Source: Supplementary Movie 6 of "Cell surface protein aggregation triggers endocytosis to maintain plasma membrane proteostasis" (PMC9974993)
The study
The authors add antibodies against the cell-surface receptor HER2 to cultured human breast cancer cells and study how the bound antibody and receptor are taken into the cell. The main antibody, BS4, recognises two different sites on HER2 and was already known to be internalised.

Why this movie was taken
It follows the plasma membrane and the antibody together in living SkBr3 cells, in a peripheral region. Green is GFP-GPI, a membrane-anchored GFP that marks the plasma membrane; it was introduced by transfection, so not every cell need be green. Magenta is BS4 labelled with the dye DyLight650. Imaging began immediately after BS4 was added; no inhibitor is mentioned. There is one panel with both colours overlaid, probably a maximum intensity projection of a 3.6 µm deep stack. Stacks were taken every 10 s; the printed clock (min:sec) runs from 00:00 to 15:00. Scale bar 5 µm.

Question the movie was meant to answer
What do the plasma membrane and the bound antibody do, in shape and position, during the minutes after BS4 is added?

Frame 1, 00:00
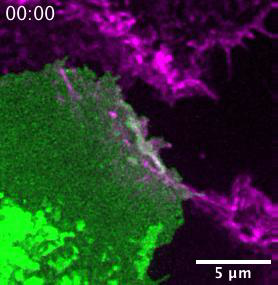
These are SkBr3 breast cancer cells, which carry a very large excess of HER2 on their surface. HER2 has no known ligand of its own and normally resists internalisation; in earlier work on these cells it was concentrated on membrane ruffles and protrusions. BS4 grips two sites on HER2, so it can link receptors into networks. The experiment asks how the membrane carrying those networks behaves: small clathrin-coated pits would be hard to resolve here, whereas ruffles that fold over and close into large vacuoles should be visible in the GFP-GPI membrane.

At time zero BS4 is already bound. One transfected cell spreads a broad, thin lamella with uniform GFP-GPI, brighter toward the interior, probably where membrane is stacked or held in internal compartments. Along its free margin, GFP-GPI and BS4 coincide in a narrow ridge with small projections, consistent with a ruffle or folded edge. The rest of its lamella carries little BS4, perhaps because HER2 is sparse there or binding is incomplete. Neighbours without visible GFP show BS4 on ruffle-like folds and slender protrusions, one meeting the transfected cell. A few BS4 spots lie just behind the margin, but a projection cannot show whether they are surface clusters or vesicles.

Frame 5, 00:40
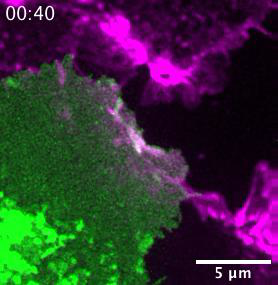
Ruffles are folding and drawing membrane together within tens of seconds, and bound BS4 moves with them. The transfected cell first fills its ragged free margin with a thin lamellipodium, probably pushed by branched actin. Part of that edge then withdraws by about 1 µm while an adjoining lobe keeps advancing toward the neighbour. Between them the earlier ridge compacts into a short patch rich in both GFP-GPI and BS4, as expected where a fold stacks membrane, although local antibody clustering could add to it.

In the neighbour beyond the free edge, loose BS4-bearing folds gather into dense masses. One forms a ring around a dark centre by 00:30 that persists at 00:40: perhaps a ruffle curling into a cup, but its closure cannot be judged here. The other neighbour raises broad, steep-edged ruffles, and a small flap rises on the bridge between cells. BS4 brightens on both neighbours, probably from continued binding as well as folding. None of this yet demonstrates uptake.

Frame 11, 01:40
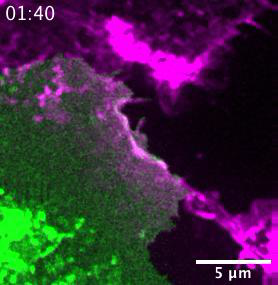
The membrane keeps turning over at the edges. The transfected cell's margin first pushes forward, then from about 01:10 draws back into a concave notch, leaving thin projections that are probably retraction fibres or filopodia. BS4 and GFP-GPI narrow into a rim along this edge, as expected if the withdrawing lamellipodium folds on itself. Below the bridge, most of the margin holds or withdraws slightly and only its lowest part advances, by about 1 µm, while GFP-GPI-rich patches there fade, perhaps as folds flatten out.

Near the upper contact, a BS4 streak and faint haze give way to a cluster of discrete spots. GFP-GPI is not obviously enriched in them, which fits HER2 crosslinking into surface clusters, but small vesicles or overlapping neighbour membrane remain possible.

The upper neighbour's folds merge into one dense band as bound BS4 accumulates, and the ring's dark centre shrinks to a slit. BS4 is clipped at maximum there, which can itself hide a hollow, so the band gives no evidence for or against a sealed vacuole. The other neighbour's tall ruffle falls back; by 01:20 BS4 outlines dark gaps in its interior side. These could be cups, young vacuoles or spaces between folds.

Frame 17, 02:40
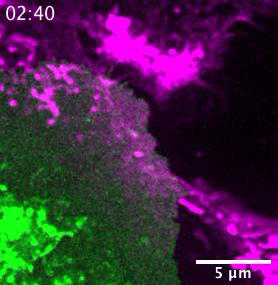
The transfected cell reverses its retraction: a lamellipodium, probably driven by renewed actin polymerisation, refills the notch by about 02:20, and the edge facing the other neighbour also advances, each by roughly 2 µm. The folded rim breaks up as this happens. Its BS4 and GFP-GPI partly spread into the new lamella and partly remain as a few spots behind the edge. So much of that fold reopened rather than sealing, although the spots could be residual folds, surface clusters or small vesicles.

Near the upper contact, BS4 spots multiply and join into branched chains, beginning with a thin streak at 01:50. GFP-GPI still does not rise with them. Crosslinked HER2 clusters merging on the surface would fit, but similar loops and spots now lie just across the border, so the neighbour's overlapping protrusions become a stronger alternative.

The upper neighbour's dense band persists. The other neighbour's ruffle flattens into a streaked sheet with rounded BS4 spots, and its earlier dark gaps are no longer recognisable, which weakens the case for stable vacuoles there.

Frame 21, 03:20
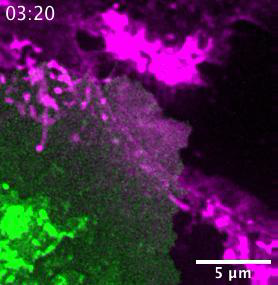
The transfected cell's protrusion now builds a broad lobe over the free edge, advancing about 2-2.5 µm in 40 s, a pace suited to a lamellipodium driven by actin polymerisation. BS4 lies diffusely through this new membrane with GFP-GPI, so HER2 on this lamella remains largely dispersed or mobile. The spot behind the edge lasts until 03:10, then fades, giving no sign of a stable compartment.

Near the upper contact, a thin BS4 process about 4 µm long appears within 10 s by 03:00, then shortens by roughly 2 µm. By 03:20 a bright round BS4 spot sits at its end, either a swollen tip or a separate cluster it happens to meet. GFP-GPI does not rise along the process. A neighbour's filopodium sweeping across and recoiling seems likely, though a pulled membrane tubule is possible.

The other neighbour spreads a faint BS4-bearing sheet along the bridge while its spots gather into clumps. The upper neighbour's mass becomes jagged and gaps widen beside it; these lie around folds and do not establish vacuoles.

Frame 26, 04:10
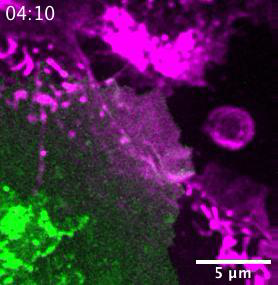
The transfected cell's lobe shifts from simple spreading to ruffling. It fills in the margin facing the upper neighbour, while its blunt tip moves toward the other neighbour. There, from 03:50, GFP-GPI and BS4 sharpen together into a crest nearly 2 µm long, with curved streaks trailing inward by 04:10. Shared enrichment suggests lamellipodial membrane buckling or folding, probably through actin-driven protrusion against resistance, and carrying BS4-bound HER2 with it. No closed compartment is visible there.

The thin BS4 process grows almost 3 µm and swings sideways without matching GFP-GPI, favouring a neighbour's filopodium. Its tip passes the bright spot, which stays nearly stationary and is therefore a separate cluster. Nearby spots consolidate into rods, and the other neighbour's clumps open into fingers around gaps, below its spreading sheet.

At 04:10 a BS4-rimmed, GFP-negative sphere about 3 µm wide appears abruptly in the cell-free space. It is probably a drifting bleb or membrane fragment from an untransfected cell, not an internalised vacuole.

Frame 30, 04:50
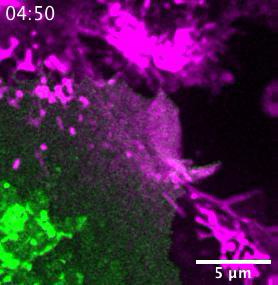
The transfected cell now converts its ruffling lobe tip into a narrow protrusion. From 04:20 the crest gathers into a tapered spike rich in both GFP-GPI and BS4, which reaches about 2 µm beyond the former tip and by 04:50 has swung away from the other neighbour. Folds tangle at its base while the lobe margin beside it smooths and the blunt tip withdraws slightly. A ruffle folding edge-on, probably supported by bundled actin, would explain this; BS4-bound HER2 stays with the surface membrane, and no vacuole is seen sealing.

The other neighbour's thin sheet collapses into branched, BS4-bearing processes, and its fingers merge into a meshwork with small ring-like gaps, whose closure cannot be judged. Near the upper contact, a BS4 loop lasts from 04:20 to 04:40, then breaks into clumps without GFP-GPI enrichment. The long process disappears, leaving spots, consistent with filopodial withdrawal.

The sphere jumps several micrometres in 10 s, supporting a free-floating fragment.

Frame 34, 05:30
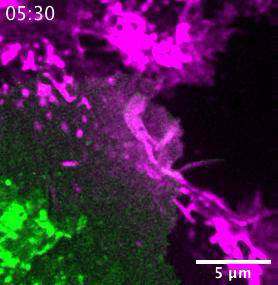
The transfected cell's lobe turns from protruding to folding back on itself, the kind of ruffle behaviour that could trap a large vacuole. At 05:00 its convex margin pulls in by about 1-2 µm and thickens into a crescent rich in both GFP-GPI and BS4. A companion 3D rendering of this cell (Supplementary Movie 7) shows the crescent as an upright wall about 3 µm or more tall, so the lamella has lifted off rather than simply shortened. By 05:10 a thin veil has spread beyond the wall, with its own raised lip. By 05:20 wall and lip curve around a darker hollow about 2 µm across, an open cup. At 05:30 the lip meets the wall in a V and the hollow persists between them, with thin membrane outside it, so the cup is being reshaped rather than lost. The wall has become a double-edged band about 5 µm long. BS4-bound HER2 follows the membrane throughout.

The spike thins into a curved filament, suggesting a filopodium or retraction fibre left as the ruffle withdrew. Deeper in the cell, a BS4 rod near the interior GFP-GPI compartments disappears between 05:20 and 05:30 while a similar rod appears about 3 µm nearer the edge. One structure moving at about 0.3 µm/s, a motor-like pace, would explain this, though its identity across the jump is unproven. The other neighbour's meshwork mostly condenses. The upper neighbour's mass shows small dark holes, not yet demonstrably vacuoles.

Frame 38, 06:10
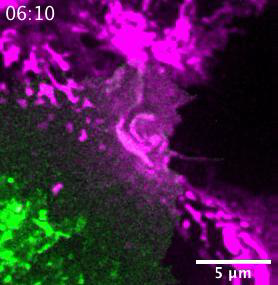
The transfected cell's open cup closes up into a circular ruffle, the clearest cup so far and a plausible precursor of a macropinosome. The hollow seen since 05:20 stays in place, shifting only about 1 µm inward, so one cup matures here over nearly a minute. At 05:40 the rolled band splays into separate folds, which argues against it having been a sealed tube. By 05:50 nested folds, rich in both GFP-GPI and BS4, almost encircle a hollow about 2-2.5 µm wide. The inner ring then tightens to about 2 µm, as expected if actin-supported walls draw inward. By 06:10 it is a hook open toward the free margin, with a bright crescent behind it. BS4-bound HER2 lines the cup, but sealing is not shown; the companion 3D rendering also shows gaps through the ruffle, though its walls are cut off at the top of the imaged depth.

Meanwhile a thin lamellipodium fills the recess toward the upper neighbour, advancing about 1.5-2 µm and raising a new fold.

Behind the edge, the BS4 rod without GFP-GPI enrichment makes back-and-forth steps of 1-2 µm per frame, with net movement inward to within about 2 µm of the interior GFP-GPI compartments. Such runs suit a vesicle or short tubule carried on microtubules, although a loosely attached surface cluster is possible.

The other neighbour's bridging strands break into rods and beads, probably as its processes retract or collapse.

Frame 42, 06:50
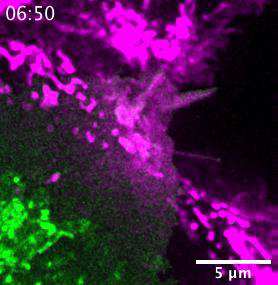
The circular ruffle collapses rather than leaving a recognisable vacuole: by 06:20 its hook and rear crescent have crumpled together, and the hollow is gone. The folds then compact into a patch about 2 µm across, rich in GFP-GPI and BS4. A small sealed lumen could hide there, but flattened surface folds explain it equally well. In macrophages, ruffles that look closed can fall back into the surface when sealing fails [PMC8355319]. One round BS4 spot at the crescent's inner end persists from 06:20 to 06:50, a possible vesicle or a surface cluster left behind.

Meanwhile, the fold toward the upper neighbour lengthens, then by 06:30 bows around a second shallow hollow about 2-3 µm wide. This breaks into tangled folds at 06:40 and gathers into a second dense patch by 06:50. As the lamellipodium around it draws in, its membrane forms two tapered spikes, one reaching about 3 µm into free space, probably ruffles folded edge-on.

The BS4 rod deeper in the cell stops making long excursions and jitters by less than 1 µm about 2 µm from the interior GFP-GPI compartments, as a captured or slowed vesicle might. Near the upper contact, BS4 chains and spots merge and separate without GFP-GPI enrichment, so their cell of origin stays uncertain.

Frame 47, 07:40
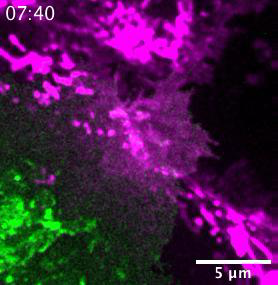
The transfected cell switches from folding back to spreading again, and most of its folded membrane loosens instead of becoming a recognisable vacuole. By 07:00 the spikes are merging into a lamellipodium that fills in beside them. This then sweeps about 2.5 µm into free space, taking over the thin filament's position and ending in a serrated edge, probably with short actin-bundled projections. BS4 lies diffusely across it with GFP-GPI. Toward the upper neighbour the same cell withdraws, opening a gap crossed by fine strands, probably retraction fibres.

The upper dense patch frays into branches and clumps. The lower one rounds up by 07:10, then narrows into a beaded streak. Residual folds or clustered HER2 would explain this, though small vesicles could remain.

Behind them, a row of round BS4 spots persists while the folds change, making small vesicles more plausible, but surface clusters remain possible. Deeper in, the BS4 rod stays within about 2 µm of the interior GFP-GPI compartments throughout this minute, changing outline but hardly moving. The compartments themselves reorganise into a denser network without obvious BS4 inside it.

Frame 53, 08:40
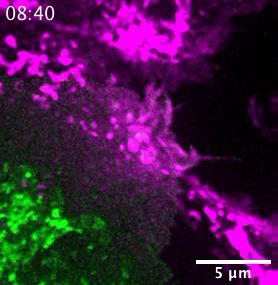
The transfected cell reverses again, folding its spread lamella back. This time the folded membrane gathers into rounded bodies, the best candidates yet for internalised vacuoles. The lobe is still broad at 07:50; by 08:00 its margin caves in between spikes, and at 08:10 a curled lip rises, rich in both GFP-GPI and BS4. The edge then withdraws about 1-2 µm, leaving stacked folds and a filament about 3 µm long, probably a filopodium or retraction fibre.

Behind it, the beaded streak condenses from 07:50, and a round body stands out by 08:10. By 08:40 several bodies about 1 µm across are rich in BS4, one with a mottled, slightly dimmer centre. GFP-GPI matches some of them, but the roundest one is not yet distinct in GFP-GPI from the folded membrane around it. Small macropinosomes would fit, but tightly crumpled surface membrane remains possible, as no closure is resolved.

The row of round BS4 spots persists, shifting slightly inward, and more appear nearer the edge, strengthening the vesicle reading. The BS4 rod beside the interior GFP-GPI compartments breaks into weaker spots by 08:40, so its fate cannot be followed. Toward the upper neighbour, a smooth lamellipodium refills part of the gap by 08:40.

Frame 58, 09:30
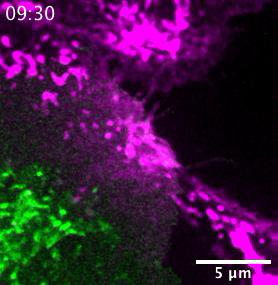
The transfected cell forms a new cup as its lobe retracts. At 08:50 its margin is still rounded, with a curled lip. By 09:00 it has crumpled into spikes, and by 09:10 the withdrawing ruffles surround a hollow. At 09:30 this has tightened into a ring about 1.3-1.5 µm across, rich in GFP-GPI and BS4, with a small dark centre. Membrane walls drawing together around fluid would explain this, carrying BS4-bound HER2 as lining, but a projection cannot show whether the top has sealed.

The rounded body just behind it is the stronger macropinosome candidate: it stays compact and shifts only about 0.4 µm while the edge draws back 1-2 µm. GFP-GPI now stands clearly above its surroundings in it, together with BS4, so it is made of this cell's own membrane. A mottled neighbour merges into overlapping folds, so that one's identity is weaker. Fine strands left outside are probably retraction fibres.

Round BS4 spots nearest the folds persist, while those further inward dim. A few faint BS4 spots lie near the interior GFP-GPI compartments, where the bright rod had parked earlier. They may be its remnants or deeper vesicles, but I cannot trace them from the edge.

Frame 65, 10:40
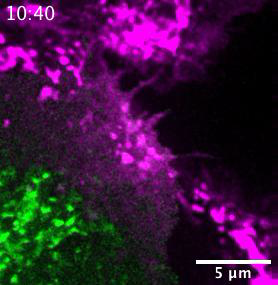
The transfected cell is losing its folded ruffles but leaving compact bodies behind, as expected if some of that membrane has sealed off inside. The 09:30 ring does not last: its dark centre is gone by 09:40, so it either reopened or collapsed. The folds then thin, and from 10:00 separate into several rounded bodies up to about 0.8 µm across, still rich in BS4 and GFP-GPI. The earlier compact body outlasts all this rearrangement, shifting only about 0.5 µm. At 10:00 its GFP-GPI is more than twice that of the membrane around it, whereas equally bright BS4 spots in the untransfected neighbour show almost none, so it is a real concentration of the transfected cell's membrane. That makes it the best macropinosome candidate, though a residual surface knot is not excluded.

Toward the upper neighbour, the cell's margin draws back about 1 µm while a tapered spike and fine strands remain, probably folded ruffle and retraction fibres. The neighbour's thin sheet also recedes to strands.

The two round BS4 spots nearest the folds persist until about 10:20, then regroup with others, while most spots further inward fade, so their delivery deeper into the cell is not shown.

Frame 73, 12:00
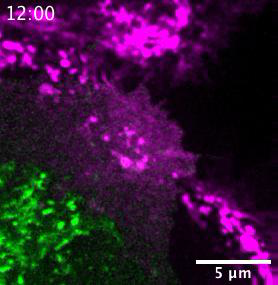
The transfected cell swings back to spreading, and this separates loose folds from more durable bodies. From 10:50 a lamellipodium, probably driven by renewed actin polymerisation, fills in around the spike. It advances about 1.5-2 µm, then by 11:50 fills a second lobe beneath the thin filament, which is progressively overtaken. The new membrane carries BS4 diffusely with GFP-GPI, while several bodies nearer the upper neighbour fade or shrink, as expected if they were folds reopening.

The older compact body and an adjacent one persist, moving only about 0.3 µm as the edge leaves them 4-5 µm behind. Surviving this unfolding favours sealed macropinosomes lined with BS4-bound HER2, although knotted surface membrane is still possible. One round BS4 spot drifts about 0.5 µm inward and another condenses from a faint patch, both plausible vesicles.

A BS4 spot at the old margin stays put while membrane spreads past it, so immobility alone does not prove internalisation.

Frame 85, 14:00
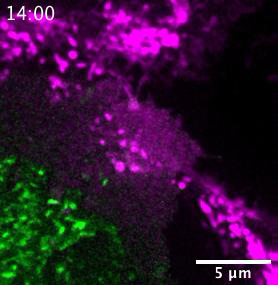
The transfected cell now spreads quietly while its folded remnants sort into separate bodies. By 12:40 its two lobes have merged into one rounded lamella, which stays broadly extended despite a brief notch, and BS4 remains diffuse in it with GFP-GPI. No new cup forms on the free edge. Behind it, the clumped patch resolves by 14:00 into a row of rounded BS4 spots, and most carry a GFP-GPI peak too. They therefore belong to this cell's membrane, as vesicles or as small surface clusters. The older compact body and its partner persist and move inward about 0.4-0.5 µm, about 5 µm behind the edge, which further favours sealed macropinosomes. Two smaller spots drift in opposite directions, one about 1 µm toward the free edge, so inward transport is not uniform.

Toward the upper neighbour, the margin withdraws about 1 µm along forked strands and gathers a small patch rich in both markers, probably a new fold.

The BS4 clusters at the upper contact shift together by about 0.7-0.8 µm, suggesting one shared structure. Their GFP-GPI rises hardly more than that of spots in the untransfected neighbour beyond the bridge, so the upper neighbour's membrane is more likely than vesicles in this cell.

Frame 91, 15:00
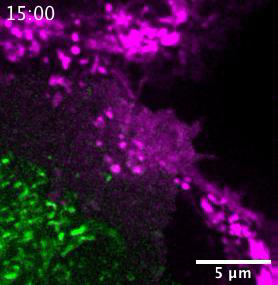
The transfected cell ends the movie by swinging back from quiet spreading to mild retraction. From 14:20 its free margin becomes scalloped, and by 15:00 parts have withdrawn roughly 0.5 µm between short spikes, probably filopodia or retraction fibres. No new cup forms. The small patch rich in both markers toward the upper neighbour persists until 14:30, then disperses, so that fold apparently opened out rather than sealing.

The older compact body drifts another 0.3 µm inward and stays bright in BS4, with GFP-GPI still about twice that around it. It has now travelled roughly 2 µm since 08:00 and remains the best macropinosome candidate, while its partner barely moves. In the row beside them, some BS4 spots dim or rearrange, yet a faint spot farther up enlarges beside its neighbour, so these structures remain dynamic. Near the upper contact, a GFP-GPI streak about 1 µm long without obvious BS4 recurs and ends as a dot, perhaps a tubular secretory or recycling carrier.

Several BS4 clusters nearest the upper neighbour shift about 0.3 µm along with its folds, further favouring neighbour membrane. Over these 15 minutes, repeated ruffling carries BS4-bound HER2 and leaves plausible vacuoles behind, but sealing is never directly resolved.

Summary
HER2-overexpressing SkBr3 cells continually raise, fold and flatten their edge membrane, probably by actin polymerisation, and BS4-bound HER2 travels with it. The transfected cell starts with a narrow ridge rich in GFP-GPI and BS4 (00:00), then spreads a lamellipodium carrying diffuse BS4 (03:20). This buckles into a crest (04:10), and at 05:00 the lobe folds back as an upright wall, about 3 µm or more tall in a companion 3D view. From 05:20 wall and lip enclose one hollow about 2 µm across, which becomes a circular ruffle (05:50-06:10) and collapses by 06:20. Spreading resumes at 07:00-07:40, followed by a second folding phase with rounded bodies (08:40) and a small ring (09:10-09:30) that is lost by 09:40. When the lamella spreads again (10:50-14:00), loose folds open out, but compact bodies rich in BS4 and GFP-GPI remain about 5 µm behind the edge. The best one moves about 2 µm, mostly inward, between 08:00 and 15:00. At 15:00 the margin is mildly retracting. The neighbours' BS4-bearing ruffles meanwhile gather into dense masses, processes and clumps. GFP-GPI in the lamella falls by roughly 85%, probably mainly through bleaching, so marker ratios cannot be compared between early and late frames.

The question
After BS4 addition, the plasma membrane ruffles, stands up as walls, curls into cups and folds back over minutes, while bound BS4 follows these shapes and becomes concentrated in them. Some BS4 ends in compact bodies behind the edge. The movie answers the question about shape and position well, but uptake only partly. Frames at 04:10, 05:20-06:10 and 09:10-09:30 show folding and cups; 08:40-15:00 show the persistent bodies, the best macropinosome candidates. The first cup kept its hollow for nearly a minute, the second for about 20-30 s. No sealing is resolved, and a projection cannot separate vesicles from surface knots. Nor does it exclude small-pit entry: another biparatopic HER2 antibody enters mainly by clathrin and dynamin in BT-474 cells [PMC7551206]. This movie has no recording before BS4. In the study's before-and-after recording (Supplementary Movie 2), edge movement did not rise in the 20 minutes after BS4, so the antibody most likely rides on ruffling that is already under way.

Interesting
Ruffling and BS4 share one stretch of the transfected cell's edge; below the bridge the margin advances once, before 02:40, then hardly moves and carries several-fold less BS4. Since overall edge movement did not increase with BS4 in the companion recording, HER2 accumulating where ruffling already occurs is more likely than HER2 networks starting it. In fixed SkBr3 cells, however, HER2 crosslinked through trastuzumab was associated with extensive ruffling [PMC7097966], so a local effect remains possible. Image an actin reporter before and after BS4, and compare with a monovalent fragment.

Late in the movie, most BS4 spots behind the free edge carry a GFP-GPI peak about twice their surroundings, whereas spots at the upper contact rise little more than those in the untransfected neighbour. The first group therefore belongs to the transfected cell's membrane, and the second is probably the upper neighbour's. Confidence is moderate; whether the first group is internal is unknown. Label each cell differently and use a surface-quench or acid-wash test.

A BS4 rod without GFP-GPI enrichment makes 1-3 µm steps per frame around 05:30-06:10, then stays within about 2 µm of the interior GFP-GPI compartments until about 08:00 before breaking up. It behaves like a carrier on microtubules, but its origin was not seen. Confidence is moderate that it moves like a vesicle. Track it with an endosome marker and with microtubules disrupted.

The interior GFP-GPI compartments change from dense masses to scattered, tubule-like elements without obvious BS4. They may be secretory or recycling membranes changing shape, though bleaching could exaggerate this. Confidence is moderate for the rearrangement and low for identity. Use Golgi and recycling-endosome markers, with no-antibody controls.

